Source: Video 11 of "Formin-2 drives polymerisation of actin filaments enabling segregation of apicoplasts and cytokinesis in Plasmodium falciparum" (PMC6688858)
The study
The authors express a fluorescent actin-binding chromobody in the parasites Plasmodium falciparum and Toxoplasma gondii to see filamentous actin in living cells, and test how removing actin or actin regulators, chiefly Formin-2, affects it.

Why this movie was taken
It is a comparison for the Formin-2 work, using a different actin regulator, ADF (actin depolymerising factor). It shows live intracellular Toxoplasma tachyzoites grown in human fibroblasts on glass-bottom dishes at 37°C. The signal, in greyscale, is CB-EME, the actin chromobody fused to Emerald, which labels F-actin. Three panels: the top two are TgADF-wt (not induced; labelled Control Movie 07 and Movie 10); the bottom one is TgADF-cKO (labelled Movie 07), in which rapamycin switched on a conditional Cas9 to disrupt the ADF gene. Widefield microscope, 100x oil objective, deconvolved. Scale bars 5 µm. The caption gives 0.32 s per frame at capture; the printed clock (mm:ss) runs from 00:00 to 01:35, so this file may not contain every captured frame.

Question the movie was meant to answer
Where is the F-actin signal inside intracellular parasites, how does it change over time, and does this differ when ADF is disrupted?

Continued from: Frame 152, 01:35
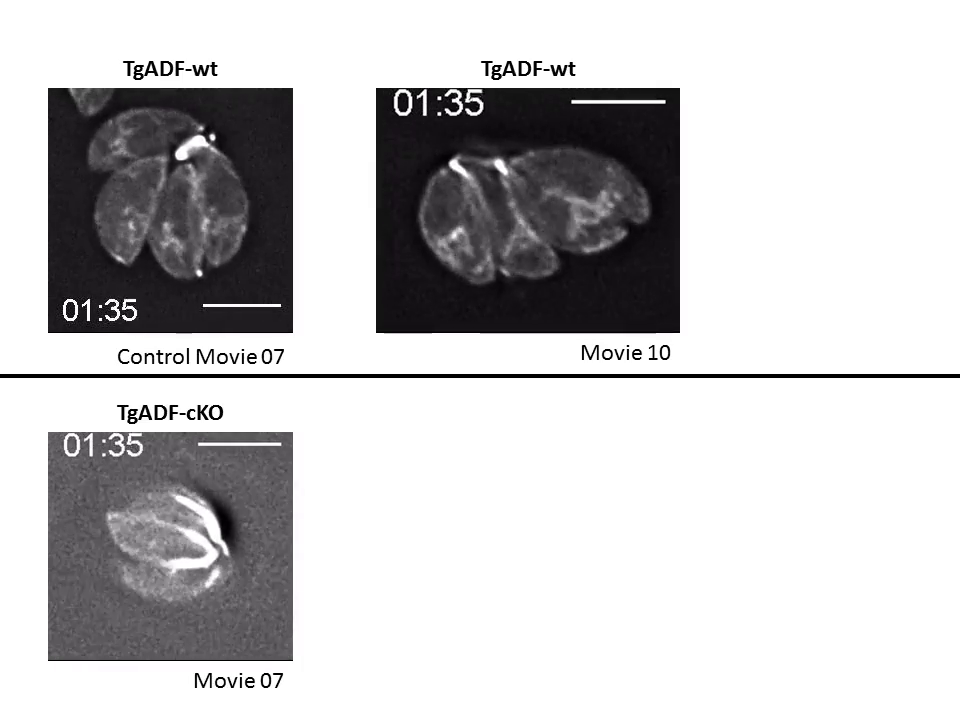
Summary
Intracellular *Toxoplasma* tachyzoites keep F-actin in pools with different dynamics. With ADF present, a mesh on the apical side of the presumed nucleus, probably near the Golgi and apicoplast, gathers into nodes and spreads into strands within seconds. In the first control, the right-hand parasite's patch (00:00) becomes a thin strand (00:21), a branched fan (00:57) and a new arm (01:35), and the middle parasite's mesh closes into a ring at 01:26–01:30 before breaking up. In the second, the leftmost parasite's mesh repeatedly condenses and loosens. Sisters are out of step, and most outlines barely move. Filament turnover, which depends on the monomer pool that ADF controls, and myosin-driven movement could both contribute.

The basal hub, probably the residual body network, persists throughout but changes shape more slowly. In the ADF-cKO vacuole, thick bundles converge at one end from 00:00 to 01:35, with a smaller cap at the opposite pole of one parasite. The cytoplasm holds only faint grains that shift over seconds, such as a band of spots at 00:05–00:08 and one spot at 00:28–00:38. The bundles are not wholly unchanged: the gap between the upper strands narrows, and a rim segment near the lower parasite's basal end strengthens between about 00:33 and 01:10. Focus could explain both.

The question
Partly answered. In controls, F-actin lies in an apical-side mesh, at the rim, in strands along neighbouring parasites and at the basal hub; the mesh rearranges continually while the hub lasts (00:00, 00:21, 00:57, 01:21, 01:35). In the ADF-cKO vacuole, F-actin is mostly in thick bundles that keep their convergence, with weak rim and cytoplasmic signal (same times). The difference in location and in the mesh cycle is clear in these vacuoles, and it agrees with earlier ADF depletion (PMC5375643). The cause is less so: *Toxoplasma* ADF mainly sequesters monomers (PMC10902351), so the bundles may reflect excess assembly rather than failed severing. There is one knockout vacuole, its high background could hide fine filaments, its rods are clipped on the display, focus drifts, and filament movement is not separated from assembly and disassembly. Parasite signal also falls by about 35–40% in all three panels, probably through bleaching, so slow dimming is not evidence of disassembly.

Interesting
1. The first control's hub bows from a nearly straight bar (00:00) into an arc (about 00:35), then partly straightens (01:21, 01:35); two small knobs beside it stay separate and the upper one fades. This long-lived pool may also remodel, without visible fusion. Confidence is moderate, because tilt or focus could do this. Fast 3D imaging would test it, and photobleaching a spot within the hub, with controls for probe exchange, would help measure turnover.

2. A spot stays at the outer end of a shared border in the first control, while a similar strand end in the second control is present at 00:00, nearly vanishes at 00:24–00:27, returns by 00:30 and fades again by 01:28. It may be a stable bundle end that drifts through focus. Formin-1 is unlikely to build it, since its loss does not alter chromobody labelling in intracellular parasites (PMC6372287). Confidence is low; a conoid marker, 3D imaging and disruption of each formin would test this.

3. The ADF-cKO bundles partly follow parasite outlines and converge at the presumed basal end. Without ADF, filaments may accumulate along the pellicle or in connections between sisters. Confidence is moderate for the placement and low for the cause. Pellicle and basal markers in 3D, electron microscopy and ADF re-expression would distinguish these, and imaging from the start of induction would show where bundles first form.

